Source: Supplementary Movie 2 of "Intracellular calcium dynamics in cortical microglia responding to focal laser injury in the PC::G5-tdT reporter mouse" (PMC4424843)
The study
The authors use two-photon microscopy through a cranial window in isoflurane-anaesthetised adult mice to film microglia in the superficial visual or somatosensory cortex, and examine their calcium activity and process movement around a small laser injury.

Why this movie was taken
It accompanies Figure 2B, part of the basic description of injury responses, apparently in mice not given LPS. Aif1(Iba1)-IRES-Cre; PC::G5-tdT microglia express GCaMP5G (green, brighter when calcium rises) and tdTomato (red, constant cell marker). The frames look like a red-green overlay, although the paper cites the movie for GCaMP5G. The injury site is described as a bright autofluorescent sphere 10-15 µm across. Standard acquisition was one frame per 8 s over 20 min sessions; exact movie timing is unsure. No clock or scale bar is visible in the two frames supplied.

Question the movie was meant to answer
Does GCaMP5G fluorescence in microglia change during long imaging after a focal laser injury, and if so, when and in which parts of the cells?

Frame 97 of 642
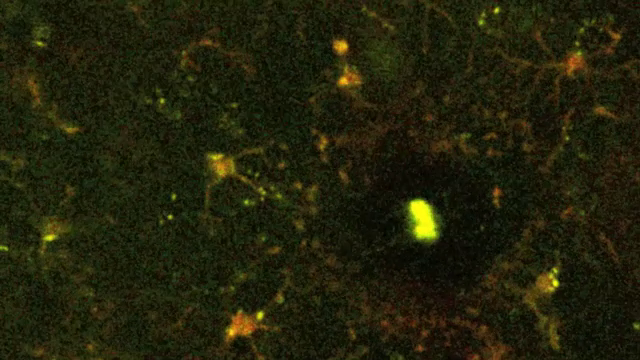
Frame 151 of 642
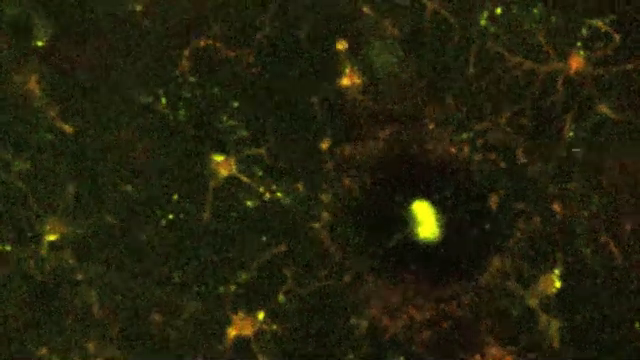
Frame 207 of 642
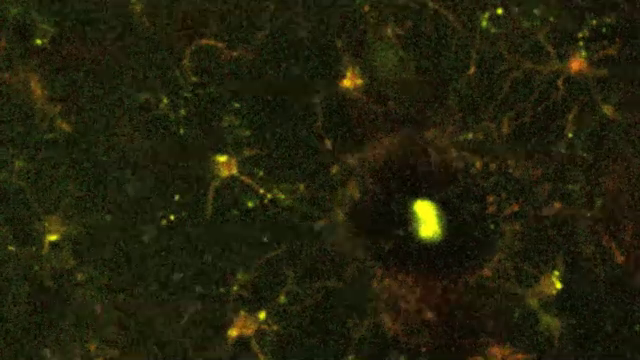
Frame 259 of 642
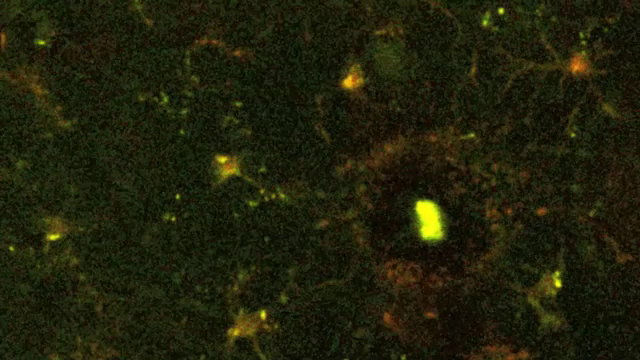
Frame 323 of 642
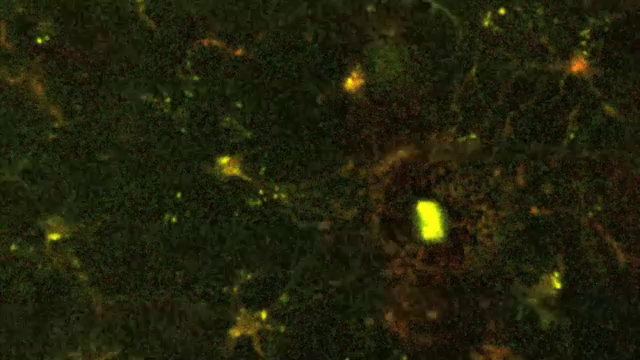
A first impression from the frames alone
Some somata slowly shift from tdTomato-dominated back toward GCaMP5G, while a distant cell does not. After the opening calcium fall, the paired cell's soma is tdTomato-dominated around frames 92-165. It then becomes compact, bright and more balanced between the two markers by about frames 439-641. The star-shaped, two-granule and paired-granule somata also lose their tdTomato dominance, though they dim as they do so. The finely branched cell's soma and the hooked process stay tdTomato-dominated, which argues against uniform tdTomato bleaching. A slow rise in basal calcium in cells engaged with the wound would be a minutes-long change that the notes' search for brief transients could miss, and it would qualify their statement of no sustained rise. Other explanations are focus leaving the nucleus, where tdTomato but not GCaMP may be present, soma rounding, or an autofluorescent granule entering focus.

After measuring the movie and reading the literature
Slow colour shift is mostly red marker fading
After a tiny laser burn, the immune-cell bodies in this movie slowly turn from orange toward yellow, but the cell said to stay unchanged shifts just as much, and fading of the red marker plus movement in focus fits better than a slow calcium rise, although two cells do brighten somewhat in green.

The tests that would settle this cannot be run here: there is no z-stack, raw data, uninjured two-colour movie or calcium-insensitive green protein. What follows is what compressed movies allow.

The first reader saw microglial cell bodies near a laser burn go from red-dominated back toward green, saw a distant cell that did not, and suggested a slow calcium rise in wound-engaged cells. The shift is real; the contrast is not.

Green/red rose in 4 of 4 named somata: paired x1.21, star x1.28, two-granule x1.43, paired-granule x1.38 between about frames 100-200 and 520-600, well beyond frame noise. But the finely branched 'control' rose x1.40, or x1.45 against the authors' separate red-only movie. It starts redder, so it still looks orange, and it is hardly more distant than two of the others. A scan of 35 spots found red down in 32, green down in 26, and ratio up in 26, with no relation to distance. In the red-only movie's full field, 81 of 91 spots lost red.

The paired cell's brightening is not specific to green. Green and red rise together until about frame 250, then fall. A calcium-insensitive marker rising in step suggests focus or rounding (inference). Its eye-catching yellow spot reaches the display ceiling. The method does see calcium: it catches the published late transient in the paired-granule cell (1.02 to 1.41).

Some results go against a pure bleaching account. Green rises in 5 of 35 spots. Somatic green goes up x1.04-1.13 in the paired cell, though its total flux falls slightly, and x1.24-1.36 in the finely branched cell. So the finding's own refutation, green flat or falling in every soma, is not met. These two cells' red first rises, so movement in focus must be added, and I cannot see that directly.

The source text and figures were opened in the first batch of calls, before the measurements were complete. Supplementary Figure 2 shows tdTomato fading in this experiment and in uninjured cells, called photobleaching. Red also falls in Videos 3, 4 and 5. Figure 2B shows green falling steeply in one cell despite 'remains stable'. Supplementary Figure 3 shows slow decline being fitted and subtracted, so a slow calcium change would be missed, as the reader suspected.

Best explanation: faster loss of red than green across this field, plus focus and shape change (about 0.82). A wound-linked calcium rise is unlikely (0.05); a rise in one or a few cells unrelated to the wound is not excluded (0.09). Four other opened papers gave no report of such a rise in the passages read. What is new is only a caution: the green/red ratio cannot report basal calcium in this movie.

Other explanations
1) Slow basal calcium rise in wound-engaged cells (about 0.05). For: somatic green in the paired cell x1.04-1.13. Against: 1 of 4 engaged cells at most; green falls in the other three; total paired green flux falls slightly; red rises in step with green first; the control gains as much; no distance trend (n=35).
2) Slow calcium rise not tied to the wound, in one or a few cells (about 0.09). For: the fine cell's green rises x1.20-1.36 by three measures while red is x0.85-0.95. Against: its red (Video1 and main) does not fall as in other cells, so more soma probably entered the plane; its ratio gain equals that of the two-granule cell, whose green falls. Not excluded.
3) Focus or rounding alone. For: parallel green and red rise; visible compaction. Against: should largely cancel in G/R unless the two proteins sit in different places (nuclear tdTomato remains untested). A contributor.
4) Autofluorescent granule entering focus. For: a compact yellow spot dominates the late paired cell. Against: the ratio still rises without the brightest pixels. A contributor to its look.
5) Display clipping or compression. Against: same direction with Video1 and with bright pixels excluded. Cannot be ruled out as a small bias in 8-bit compressed files.

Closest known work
PMC4424843 (source; opened in part with Figure 2, Supplementary Figures 2 and 3): nearest result. Same experiment, same red loss, reported as bleaching in one plotted cell; what is added is only the per-soma G/R measurement and the finding that the named control also shifts.
PMC8775990 (opened, passages): two-photon bleaching of red proteins including tdTomato; same fluorophore, in E. coli colonies; no 920 nm rate found in the passages read.
PMC5713335 (opened, passages): review of this reporter; says ratiometric FRET is better suited to sustained calcium rises and that resting microglia hold higher calcium than neurons; no drift like this in the passages read.
PMC6386999 (opened, passages): microglial calcium transients with ageing; no slow rise after a burn in the passages read.
PMC7402678 (opened, passages): microglial GCaMP6 in awake mice, with effects of window preparation and isoflurane; no burn-linked basal rise in the passages read.

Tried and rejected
The finely branched cell as a no-change control: it changes x1.40-1.45. Excluding granule-like, bright and repeated-frame pixels: did not abolish the ratio rise. Gain against distance: none in six cells or 35 spots. Gain against starting ratio: no clear relation (rho -0.19, p=0.26). Registration of Video1 at equal scale failed; scale 1.78 worked. Automated ratios in Videos 3 and 5 discarded as meaningless. The 35-spot scan includes several objects that vanish, whose ratios are near zero or negative; they are counted as not rising.

